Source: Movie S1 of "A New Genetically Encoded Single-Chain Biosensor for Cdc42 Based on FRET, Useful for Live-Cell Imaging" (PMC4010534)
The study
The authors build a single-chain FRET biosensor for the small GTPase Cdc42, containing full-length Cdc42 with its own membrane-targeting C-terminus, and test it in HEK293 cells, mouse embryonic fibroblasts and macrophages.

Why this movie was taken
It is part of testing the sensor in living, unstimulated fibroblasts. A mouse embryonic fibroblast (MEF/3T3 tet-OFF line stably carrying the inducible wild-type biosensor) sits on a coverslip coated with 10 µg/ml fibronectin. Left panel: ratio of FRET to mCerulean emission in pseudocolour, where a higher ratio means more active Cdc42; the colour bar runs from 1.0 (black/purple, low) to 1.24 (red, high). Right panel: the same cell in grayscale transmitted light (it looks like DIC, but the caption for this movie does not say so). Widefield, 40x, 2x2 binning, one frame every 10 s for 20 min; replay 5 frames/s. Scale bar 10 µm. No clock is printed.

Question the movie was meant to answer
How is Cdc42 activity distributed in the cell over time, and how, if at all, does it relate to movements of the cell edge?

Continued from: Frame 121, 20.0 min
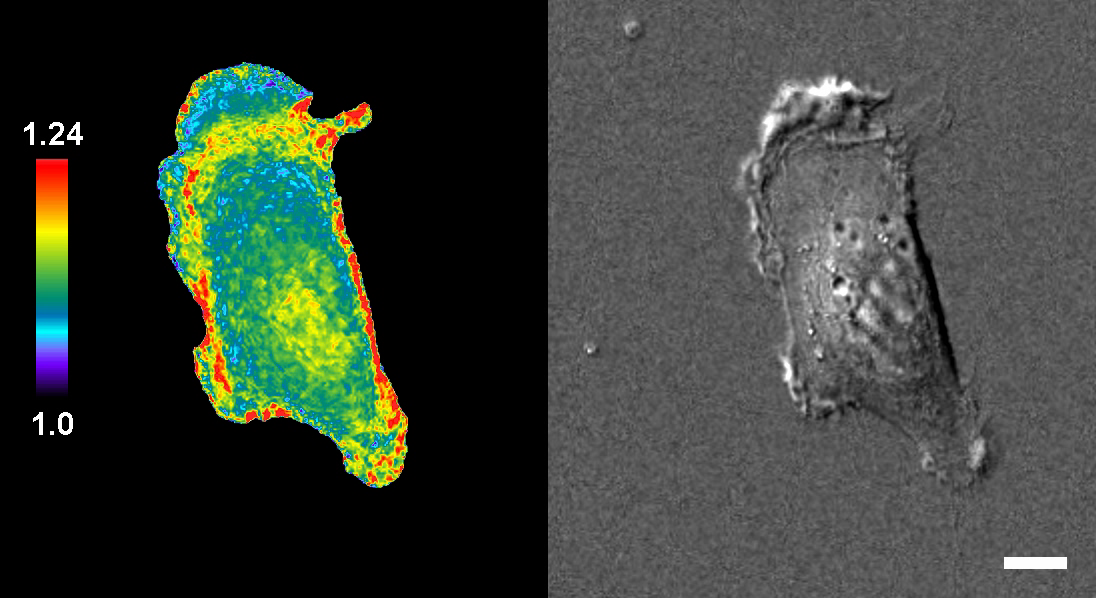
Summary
Cdc42 switches between GTP-bound and GDP-bound states under GEFs, GAPs and RhoGDI, and elsewhere is known to steer actin assembly and polarity. In this unstimulated fibroblast, activity stays highest near the margins and low in the perinuclear cytoplasm, which creeps up only slightly, while the peripheral pattern changes within minutes. The rear withdraws unevenly from the start. Its middle clears by 7.7 min, leaving retraction fibres (5.3-7 min), a spur and a tail, probably held by adhesions under actomyosin tension. The front mostly ruffles, with an active arc behind a less active margin, and advances only in bursts, notably at 10.2-11.3 min. A flank lobe grows from about 3 min, spreads with an active rim until about 9.3 min, and withdraws about 11 µm between 15.2 and 17.5 min, followed by the shoulder. Two probable macropinosomes form, one from collapsing front ruffles by 5.7 min and one from a slit at the lobe's base that rounds up by 13.5 min; both move toward the nucleus. The opposite flank bulges at 13-14 min after being active but nearly still. By 20 min the cell has lost about 30% of its spread area, mostly after 15 min, and keeps a spike and compacted front ruffles; the spur's late swelling has reversed.

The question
The movie answers the distribution part clearly: active Cdc42 is concentrated in changing margin patches, along the flanks and in an arc behind the frontal ruffles (0.0, 5.7, 10.2 and 17.5 min). It answers the relation to movement only partly. Across the whole edge, the outer 1-2 µm is on average slightly more active where the margin is advancing (ratio about 1.15) than where it is retracting (about 1.12), but the link is weak (correlation about 0.25), disappears within about 40 s, has no consistent lead, and is absent 2.5-4.5 µm inside. High activity accompanies lobe and spur spreading (4.2-9.3 min), the frontal burst (10.2-11.3 min) and late spur swelling (19.5 min). Yet the shoulder advances with a mostly low rim (10.2 min), still flanks remain active, and the lobe stump and spike are active during retraction (17.2-20.0 min). Activity therefore does not predict direction. One cell, unperturbed, with ratios that are least reliable at thin edges (PMC8418531), cannot show causation.

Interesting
First, the frontal arc follows the ruffle base, while rim activity rises when the sheet flattens and advances. Cdc42 activation may shift inward as ruffles fold. I am moderately sure of the pattern, less of its cause. Test it with TIRF or confocal FRET, a volume marker and a sensor that cannot respond to Cdc42 activation.

Second, the nuclear-side flank below the lobe is active at 0-4 min, falls to moderate by 10-15 min while the lobe is out, and recovers to a continuous active strip by 17.5-20.0 min as the lobe withdraws and the edge straightens. Tension or altered adhesion might recruit GEFs there; edge thickness is a rival explanation. Confidence is low to moderate. Combine the sensor with traction-force imaging, paxillin and acute myosin inhibition.

Third, the spike stays highly active while its tip holds as the surrounding edge withdraws. Cdc42 could help preserve this attachment, or thin geometry could bias the ratio. Confidence is low. Image actin and adhesions, and inhibit Cdc42 locally with optogenetics.

